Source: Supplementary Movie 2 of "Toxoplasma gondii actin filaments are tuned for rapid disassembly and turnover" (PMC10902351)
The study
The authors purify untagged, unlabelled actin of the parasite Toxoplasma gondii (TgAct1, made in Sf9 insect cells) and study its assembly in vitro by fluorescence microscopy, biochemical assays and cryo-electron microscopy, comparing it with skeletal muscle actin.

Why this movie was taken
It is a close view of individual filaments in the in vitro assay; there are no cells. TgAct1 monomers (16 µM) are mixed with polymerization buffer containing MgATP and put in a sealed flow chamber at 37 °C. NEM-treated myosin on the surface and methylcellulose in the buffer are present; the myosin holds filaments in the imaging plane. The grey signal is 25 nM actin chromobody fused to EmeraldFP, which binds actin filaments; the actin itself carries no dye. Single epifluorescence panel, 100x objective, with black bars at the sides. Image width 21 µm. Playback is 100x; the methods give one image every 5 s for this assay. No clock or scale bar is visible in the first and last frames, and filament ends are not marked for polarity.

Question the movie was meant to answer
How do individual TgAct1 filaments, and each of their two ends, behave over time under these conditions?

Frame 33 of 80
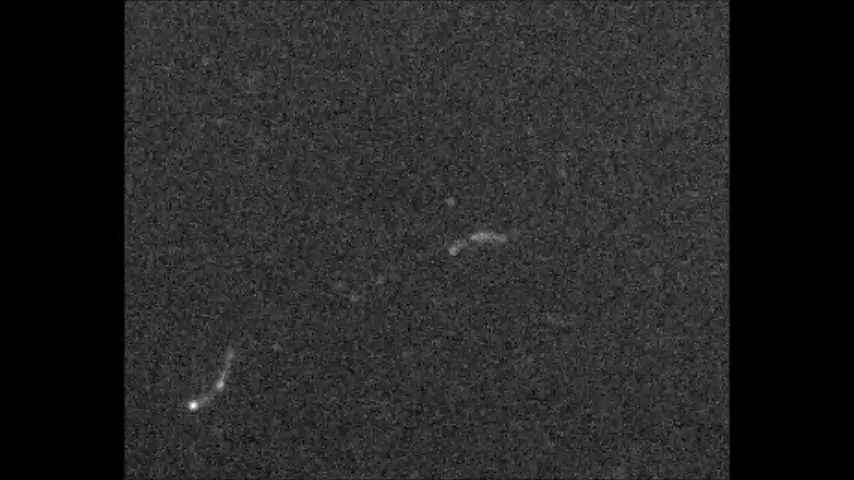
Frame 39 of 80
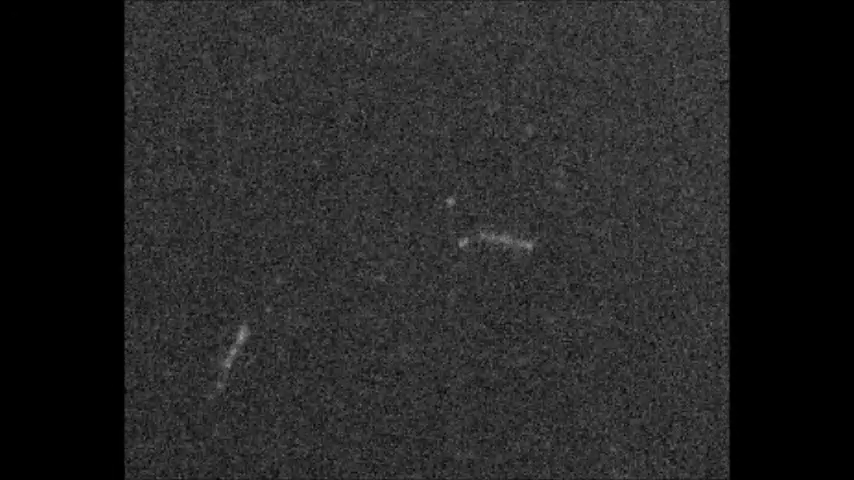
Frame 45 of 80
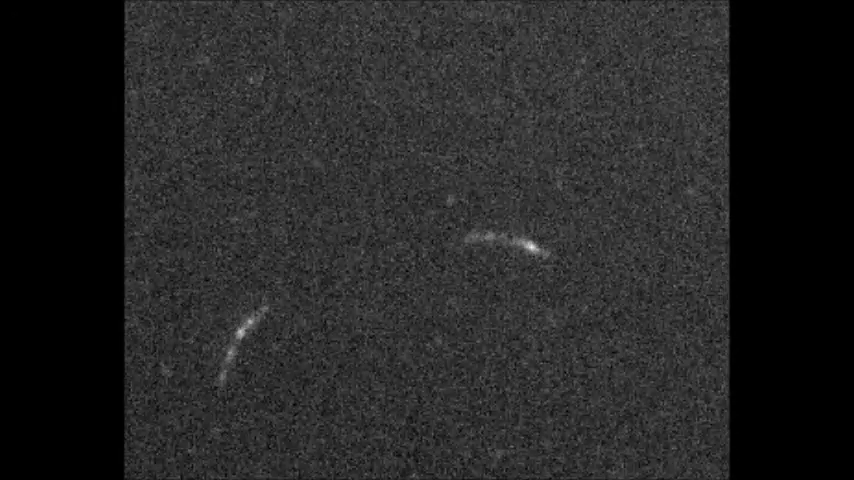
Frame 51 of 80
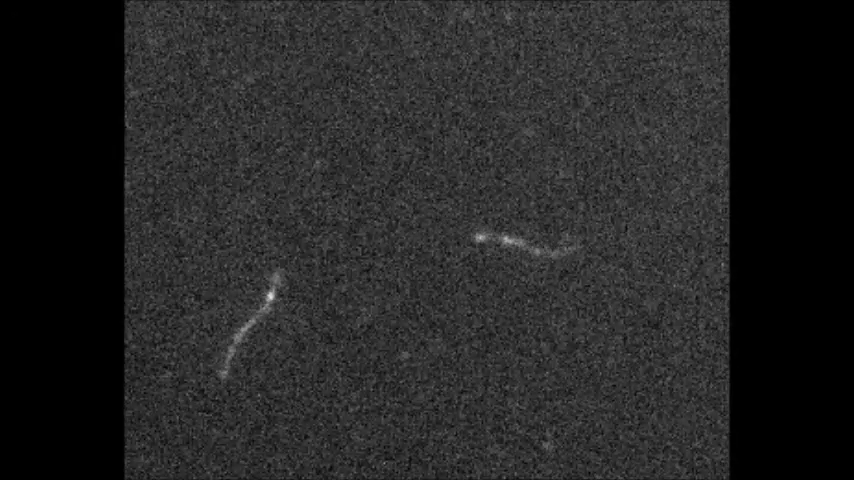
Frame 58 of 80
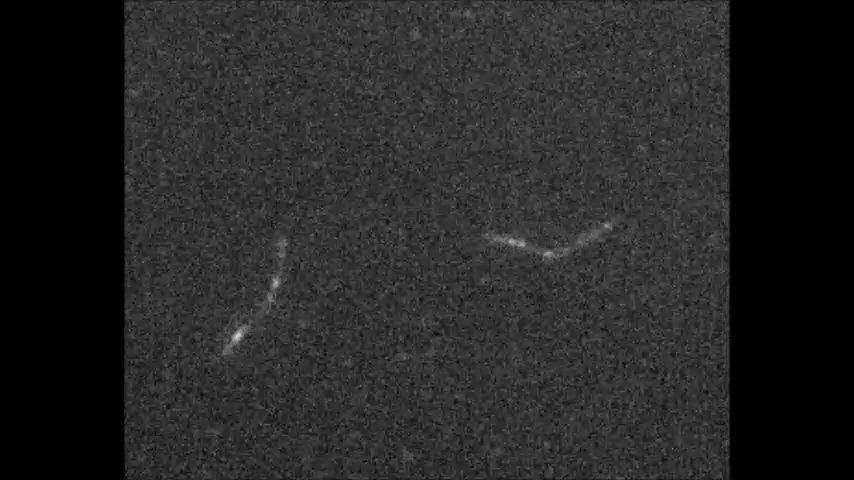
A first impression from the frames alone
Fast loss from one end of a bare filament while the other end grows. The first filament's rear retreats along its own path by several subunits per second while its tip adds about 18–20, with no cofilin or other depolymerizing protein in the assay. The body passes through places that stay fixed, so whole-filament sliding cannot explain most of it. Muscle actin pointed ends lose well under one per second in other work. Rapid turnover may therefore be built into TgAct1 itself, which would matter for a parasite with few actin regulators. End identity is inferred.

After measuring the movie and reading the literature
Bare Toxoplasma actin filaments treadmill: already reported
In this movie both Toxoplasma actin filaments, with no helper proteins, grow at one end while the other shrinks by about 5–8 subunits per second, which is the paper's own main result; in the paper's wide-field movie, 13 of 20 rear ends hardly shrink.

Limits first. Nothing marks which end is which, no muscle-actin movie is supplied, and in the paper's wide-field movie 13 of 20 rear ends that I measured hardly shrink. The claim therefore covers the two filaments of this movie.

A filament treadmills when subunits join one end and leave the other. The first reader saw this in bare Toxoplasma actin and suggested that fast loss is built into the protein. The loss is real here, and it is the paper's headline.

The left filament's rear retreats at 22 nm/s, about 8 subunits/s, while its tip advances at about 19. The right gives about 5.5 and 17. A third of the stored frames are duplicates; the 53 unique images fit 5 s spacing.

The main doubt is sliding. The reader argued that the body passes fixed places, but some bright bands are surface spots that were there before the filament. I followed the filament's own speckle texture instead. In the left filament it stays put while the rear moves, and a synthetic sliding filament was detected correctly. One early window is uninformative, and surface spots could bias the test. The right filament creeps forward for part of the movie, then lies still while its rear goes on retreating. A jump of the left rear at frames 36–37 may be detachment, but the later rate stands without it.

The paper prints all this. Its text cites this movie as treadmilling; Fig. 1g shows 6.9–8.3 subunits/s lost and 18.1–21.8 gained; Table 1 gives a pointed-end dissociation constant of 10.6 per second, 33-fold above a literature value for muscle actin. Fig. 2 adds phosphate release and nucleotide exchange, and Fig. 6 draws the model. That the speed belongs to the protein itself comes from those experiments, not from this movie. The chromobody control measures lengths and assembly, not rear loss. A later paper repeats the claim; Leishmania actin behaves in a related way.

One small note remains. Of the 20 Movie 1 ends, 4 shrink above 3 subunits/s, 3 at 1.8–2.7, and 13 below 1.5. The Methods say that pauses were excluded, so the printed rates describe moving ends. Whether still ends are paused by nature, held by myosin, or bundled cannot be told. I picked the ends by hand, and pausing is known for other actin on similar surfaces.

Verdict: real, already in the source, low interest.

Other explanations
Axial sliding through surface tethers: about 5% as the main cause for the left filament; a probable contributor in the right filament at frames about 39–60. 
Rear detaching, leaving focus or bleaching: about 5% as a main cause; it may explain the jump at frames 36–37 but not the steady loss afterwards. Movie 1 filament signal falls about 22% in 5 min. 
Chromobody destabilizing the rear: about 5%; Suppl. Fig. 3 shows no effect on length or average assembly but does not measure the pointed end. 
Depolymerizing contaminant from Sf9 cells: a few percent, inferred; the purified lane shows one main band (Fig. 1b).

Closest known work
PMC10902351 (source, opened): the same result from the same movie, matching rates; nothing is left as new in the claim itself. 
PMC11786770 (opened in passages): restates rapid TgAct1 treadmilling; studies bending stiffness. 
PMC9200798 (opened in passages): Leishmania actin depolymerizes faster than animal actin at both ends without helpers; different parasite and microfluidics. 
PMC4375888 (opened in passages): pointed ends of non-parasite actin are mostly paused, with tethers including NEM-myosin; it concerns elongation, not TgAct1 shrinkage. 
The P. falciparum actin paper (source ref. 22) is known only through the source's citation; not found in the search, not opened. 
Left over beyond these: only the count of still rears in Movie 1.

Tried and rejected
Step correlation of rear and tip: r about -0.1 in both filaments with n = 10 each, too few steps to carry weight. 
Two right-filament correlation windows at images 20–32 peaked at or near the edge of the search range and were discarded, and the left window there is uninformative. 
First Movie 1 trace caught crossings or noisy ends (d, m, n, e, s, t); 15 ends were re-measured (m still affected late) and 5 further ends added, with d retraced as F. Trace A jumps at a crossing and trace D starts at the image edge, so both rates are rough. 
My earlier statement that late-appearing or dim filaments retract is narrowed: among the 5 added ends, rates are 3.9, 0.2, 7.2, 2.7 and 4.1.

